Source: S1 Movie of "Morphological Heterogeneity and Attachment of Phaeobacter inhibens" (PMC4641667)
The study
The authors describe the cell shapes and sizes in populations of the marine Roseobacter bacterium Phaeobacter inhibens (strain DSM17395), and study how its cells attach to surfaces and to each other. Cells attached to each other by their poles make star-like multicellular groups called rosettes.

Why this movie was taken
It is one of three similar time-lapse movies (S1 to S3) following single cells over time, taken while considering two ways rosettes might arise: cells dividing and staying attached, or separate cells meeting and sticking. Bacteria were spotted on a square pad of agar with nutrient-rich 1/2YTSS medium, and the pad was inverted onto a glass-bottom dish in a microscope room heated to 30°C. It is a single phase contrast view (100× objective); cells look dark on a grey background, and no fluorescent marker or treatment is used. Images were taken every 10 min for 4 h (24 frames here). No clock or scale bar is visible in the frames supplied.

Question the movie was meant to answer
When a single cell is followed over time on a pad, what does it do, and how are any resulting cells arranged relative to one another?

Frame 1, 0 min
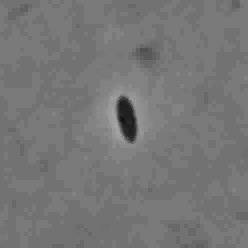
A single Phaeobacter inhibens cell sits alone on nutrient-rich agar, apparently before division: a short, phase-dark ovoid rod about two and a half times as long as wide, with no visible constriction at midcell. One end looks slightly more tapered than the other. That could reflect real differences between its poles, but one phase contrast image cannot tell old pole from new or show any surface adhesin.

In this marine alphaproteobacterium, attachment is polar: other work on roseobacters shows cells sticking to surfaces, and to each other in rosettes, by one pole, probably through secreted adhesive polysaccharide. Related alphaproteobacteria often also grow and divide asymmetrically, so the two daughters can inherit different poles. At 30°C with rich medium, the cell has what it needs to make wall, copy its DNA and build a division septum.

The film can therefore test whether division alone leaves sisters joined by their poles, as a rosette built by growth would require, or in some other arrangement. No second sharply focused cell lies nearby, so meeting and sticking has no evident partner here. The dense, evenly dark body suggests an intact cell, but only later elongation will show that it is growing.

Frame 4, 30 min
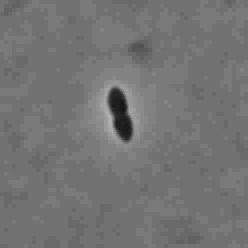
The cell is alive and dividing: it has lengthened by only about 15% in half an hour, yet it now pinches at midcell. The sides are faintly indented by 20 min and clearly waisted by 30 min, so the cell was probably already late in its cycle when filming began, with much of its elongation done. In other bacteria, including alphaproteobacteria, an FtsZ ring at midcell directs inward wall synthesis while the envelope is drawn in. The same machinery probably makes this waist, though nothing here labels it.

The two halves are nearly equal in length, so any difference between the sisters is more likely to lie in the poles they inherit than in gross size. They remain joined end to end through a phase-dark neck, and phase contrast cannot tell whether their cytoplasms are already sealed apart. The contact is thus an unfinished division, not adhesion: each forming sister's new pole faces the other, and its old pole points outward.

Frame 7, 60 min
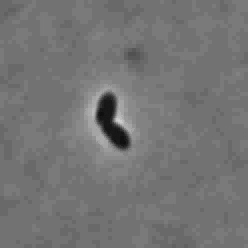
The two sisters are probably at or just past the end of cytokinesis: they now pivot about their shared division site while both keep growing. At 30 min they lay nearly in line. A slight kink shows by 40 min and deepens to about 30° at 50 min, and by 60 min they form an open V, turned by about 60° from straight, with their new poles still touching and their old poles pointing away. Measured along the bend, the pair has lengthened by roughly 15-20%.

The likely cause is mechanical. Two cells lengthening end to end against the friction of agar tend to buckle at their weakest point, the constricted junction. If wall splits unevenly around the septum, the side still attached would also act as a hinge. The gradual folding argues against the abrupt "snapping" division known from some actinobacteria.

Such flexibility suggests two separate cell bodies, but does not prove that the septum is sealed. Nor does the contact yet reveal adhesion, since residual wall, polar adhesive or simple confinement could each hold the sisters together.

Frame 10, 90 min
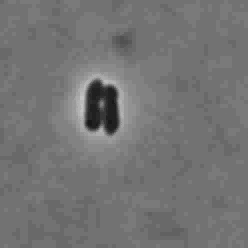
The sisters have finished separating and slid past each other, so the new poles made by this division did not stay stuck together. The sharpest step came between 60 and 70 min, when one sister's new pole left its partner's new pole and came to lie against its flank, leaving the partner's new pole free. They then slid closer more slowly, and by 90 min they lie side by side, nearly level and antiparallel, each new pole beside the other's old pole. The hinge suggested at 60 min was therefore temporary: simple folding would have kept the new poles together.

Both cells lengthened by about a quarter from 70 to 90 min, so growth pushing against agar friction probably helps drive the sliding. Capillary pull from the thin liquid film, or sticky flanks, could keep them together; flagellar motion cannot be excluded. Similar sliding is known in E. coli microcolonies. So far, division has yielded a lateral pair, not the pole-joined start of a rosette.

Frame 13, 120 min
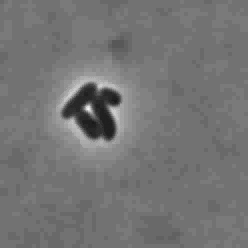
Both sisters have divided almost together, turning the pair into four cells; they kink at midcell about 60 min after the first cell did. By 100 min both are constricted and bent, but they differ: one splits into near-equal halves, while the other divides well off-centre, giving a daughter a little under half as long as its sibling. Division alone can thus add size variation to this small clone, perhaps through an off-centre FtsZ ring, which is not labelled here.

The near-equal pair repeats the earlier slide: by 110 min one daughter's new pole juts past its sibling, whose new pole abuts its flank. The short daughter instead swings outward around the division site by 110 min and tilts further by 120 min, probably with the new poles still touching. Flank-to-flank drag between neighbours probably helps bend both pairs as they lengthen.

The result is a compact cluster around a small gap, with no shared polar hub like a rosette's.

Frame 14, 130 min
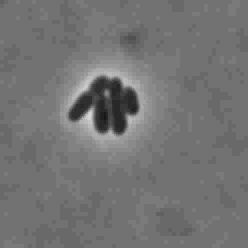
The clone rearranges from a ring around a gap into a fan, as its cells turn toward one another's flanks. The short daughter has folded back against its longer sibling, so this pair too ends up side by side. It turns by about 50° while its sibling turns the same way by nearly 20°, which closes the angle between them from about 40° to about 10°, with the sibling's end projecting past it. If the ends have not been swapped between frames, both new poles face the same way, unlike the antiparallel sliding of the first division. The inner daughter of the other pair also swings by about 40° until it lies parallel to the sibling, shrinking the gap between them. Growth against agar drag, with capillary pull or sticky flanks, could draw the cells in. Cell area rises here by nearly 20%, about twice the usual step, in this clone and in both companion movies, so the real interval may be longer than 10 min and the turning less abrupt than it looks.

In the other pair, the outer daughter looks longer and is kinked and notched near its middle. It is probably constricting, surprisingly soon after birth, though bending where its sibling's pole presses could mimic this.

The cluster now fans out like half a rosette, but its cells meet flank to flank and pole to flank, without a shared polar hub.

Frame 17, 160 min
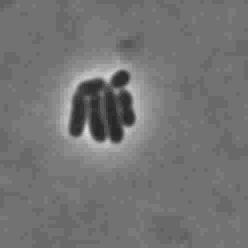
The clone is entering its third round of divisions, and one of them is strongly off-centre. The longer sibling of the short daughter is notched toward one end by 140 min, sharply pinched by 150 min, and by 160 min has released a small oval cell only about a third as long as the rest. This is the lineage's second unequal split and widens the size range. A misplaced septum is one explanation; another is a bud-like division near the pole, since large cells of the related roseobacter Dinoroseobacter shibae bud from one or both poles while small ones divide by binary fission (PMC4046655). Phase contrast cannot separate the two. The small cell then tilts outward, with only its inner corner still near its sibling's new pole, so this end-to-end contact also seems to be loosening.

The short daughter has lengthened by about a third and now shows a faint waist, at less than 60% of the length at which its sibling was first notched. It is therefore not waiting to reach its sibling's size. Both had added about the same length since their birth, which would fit control by added length, as described in E. coli (PMC5895768), though one pair cannot show it.

The outer cell's bend tightens until its two arms stand about 110° apart, supporting an incipient division rather than simple bending, though no gap is visible. Its long arm swings in beside the inner cells. The half-rosette resemblance is fading into parallel rows, as growth and lateral packing align flanks rather than gathering poles.

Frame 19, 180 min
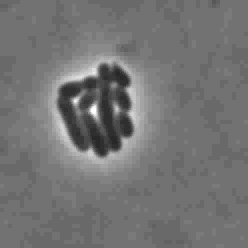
The clone is completing its third round of divisions, and the new daughters buckle and rotate, opening gaps between cells that had been packed in rows. The short daughter's waist has become a clear gap by 170 min, leaving two near-equal cells roughly in line; starting small did not prevent it from dividing. The inner cell beside the outer bent cell pinches off-centre at 170 min, and by 180 min its shorter daughter has tilted away, opening gaps inside the cluster.

The small oval cell swings by about 65° between 170 and 180 min, toward its larger sibling's flank, much like the short daughter's earlier fold. The outer cell's bend closes through a right angle at 170 min to an acute corner of about 75°, strengthening the case that its arms are separate sisters; its shorter arm now has a waist too, though overlap could mimic one.

The long central row lengthens by about a third between 170 and 180 min and reaches well past its neighbours. That is still too much for growth alone, even though cell area rises by nearly 20% in this step here and in both companion movies, which suggests an interval longer than 10 min. The row therefore probably includes sliding, a tip that had been bent over, or an overlapping cell. Growth under confinement probably drives these movements. New poles touch only briefly or in pairs, with no common hub.

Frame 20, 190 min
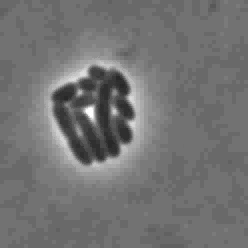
The newest small daughters are swivelling away from their sisters, while the longest cells keep growing in parallel. The outer bent cell's shorter arm now shows a clear pale gap where its waist was, supporting real constriction rather than overlap and leaving two short bodies end to end.

The long central row was indeed more than one cell: its outermost part has tilted sideways as a small, separate oval, either a daughter cut off near the pole or a neighbour that had lain in line with it. The off-centre daughter inside the cluster also turns further, until it lies almost crosswise. Short cells touch their neighbours over less flank, so pushing can probably rotate them more easily.

The outer cell's long arm lengthens by roughly 15-20%, slides past the end of the inner cell and shows a faint midcell narrowing, perhaps its next constriction. The clone is becoming parallel long cells capped by crosswise short ones, still without a shared polar hub.

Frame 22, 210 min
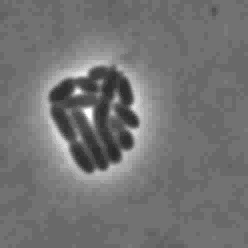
The clone is starting another round of division while still packed together, and the cells seem to be pushing over or under one another as well as sideways. The outer cell's long arm confirms the constriction suspected at 190 min: its waist is deep by 200 min, and by 210 min two near-equal bodies lie slightly offset along it. The long central cell stays smooth until 200 min, then is notched and kinked about a third of the way from one end, so it is probably dividing off-centre, although an overlapping neighbour could look similar.

The two short bodies cut from the outer cell's other arm now meet at an angle, repeating the hinge-like bending seen after earlier divisions. The crosswise inner cell looks much longer but paler, and one flank daughter has a pale inner portion. Both probably tilt out of focus or overlap neighbours, so their lengths are unreliable measures of growth. Crowding, rather than polar adhesion, best explains this tangle, which still has no common hub.

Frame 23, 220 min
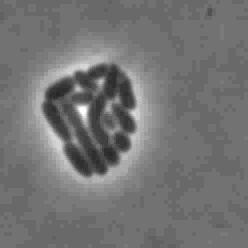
The clone keeps dividing, and the long central cell's suspected off-centre split now looks real. Its shorter end has separated at the notch and shifted sideways, so the facing ends overlap flank to flank, as after the first division. A second step has appeared near that row's opposite end, setting off a short, dark body; this may be another near-pole septum, though an overlapping neighbour could look the same. The outer long arm's two halves are now more clearly separate but still nearly in line, consistent with buckling and sliding coming only later.

The crosswise inner cell looks shorter again, and the adjacent long cell's pale end reaches it, so its earlier length was probably overlap, not growth. The flank daughter's pale inner portion now stands apart from a rounded dark body, suggesting two cells, at least one tilted or out of focus. One of the short bodies turns further outward. Growth is still crowding and displacing relatives; their poles share no common hub.

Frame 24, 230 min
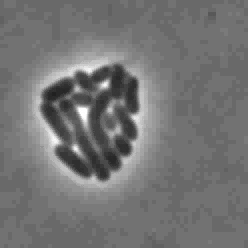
The outer long arm's new sisters are now buckling and sliding, about 20 min after their two bodies became visible, as happened after the first division. The outermost sister swings outward, so its new pole juts free while its partner's new pole tucks in against its flank. A gap opens between it and the inner long cell, so any flank adhesion or capillary pull is weak enough for growth to overcome.

The short dark body at the end of the central row is now larger and more distinct, favouring a near-pole division over overlap. The inner long cell's formerly pale end now shows a dark, rounded body, which could be another small daughter or a tip tilting into focus. On the opposite side, a flank daughter swings clear of the cell it overlapped.

One cell has become roughly 14 distinguishable bodies, though overlap makes the count uncertain. In this clone, division produced an uneven, crowded microcolony; sisters' new poles repeatedly slipped apart, and no rosette formed.

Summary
A *Phaeobacter inhibens* cell on rich agar at 30°C elongates, constricts and divides, and its growing descendants push one another into a crowded cluster. The founder was waisted by 30 min. Its near-equal daughters bent about their junction by roughly 60° at 60 min, slipped apart by 70 min and lay antiparallel by 90 min. Both constricted by 100 min, making four cells by about 120 min. A third round followed at about 130-190 min and further divisions from 200 min, leaving roughly 14 distinguishable bodies at 230 min, with about seven times the starting cell area. Successive constrictions in a lineage came roughly 40-60 min apart. Cell area jumps by nearly 20% at 120-130 and 170-180 min in all three movies of the set, so those steps may be longer than 10 min.

Several septa were off-centre, so short ovals arose beside long cells. New sisters repeatedly buckled, pivoted or slid, probably because growth worked against agar friction and confinement. Capillary pull or weak flank adhesion may have kept cells close. FtsZ, adhesins and flagella were unlabelled, so their roles remain inferred. In *E. coli*, mutants lacking flagella or their motor slide side by side on agar as often as wild type, while changing the gel suppresses it (PMC2818839), so swimming need not be involved.

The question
A single cell grows and divides repeatedly, forming an irregular microcolony. Its descendants lie side by side, end to end or crosswise, without a shared polar hub. The movie answers this clearly for one clone: 60-90 min shows sisters bending and sliding apart, 120-160 min the fan of four cells and its packing into rows, and 190-230 min the crowded cluster. Overlap makes late counts and contacts less certain. Both companion movies also end in irregular clusters without a hub.

It only partly addresses rosette origin. Division alone did not build a rosette here, but clones pressed under agar for 4 h cannot exclude that route in liquid. With no separate cells meeting, the movie does not test aggregation.

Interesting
1. Off-centre division makes unequal sisters, most clearly at 110 min, where one daughter is a little under half its sibling's length, and at 160 min, where it is about a third. Loose septum placement or bud-like division near a pole, as known in *Dinoroseobacter shibae* (PMC4046655), could generate size variation within a clone. I am confident of these two examples, less so of later overlapped ones. Labelled FtsZ and membrane, followed across many lineages, would test whether placement is random or biased toward old or new poles.

2. The short daughter seen at 110 min showed its waist at 160 min, while its longer sibling was notched by 140 min. It constricted at less than 60% of the sibling's length, after both had added a similar length. That argues against waiting for one fixed size and would fit added-length control, as described in *E. coli* (PMC5895768). This is suggestive from one pair; measuring birth length, added length and replication timing in microfluidic channels would test it.

3. Sisters often bend at the division site and then slip, so new poles may be poorly adhesive at birth. The motion is clear, but mechanics alone could explain it, and it is not universal: the short daughter here at 130 min, and the first sisters in companion movie S3, folded side by side with their new poles at the same end. Labelling polar polysaccharide, and comparing adhesin and flagellar mutants on softer and stiffer pads, would separate these causes.

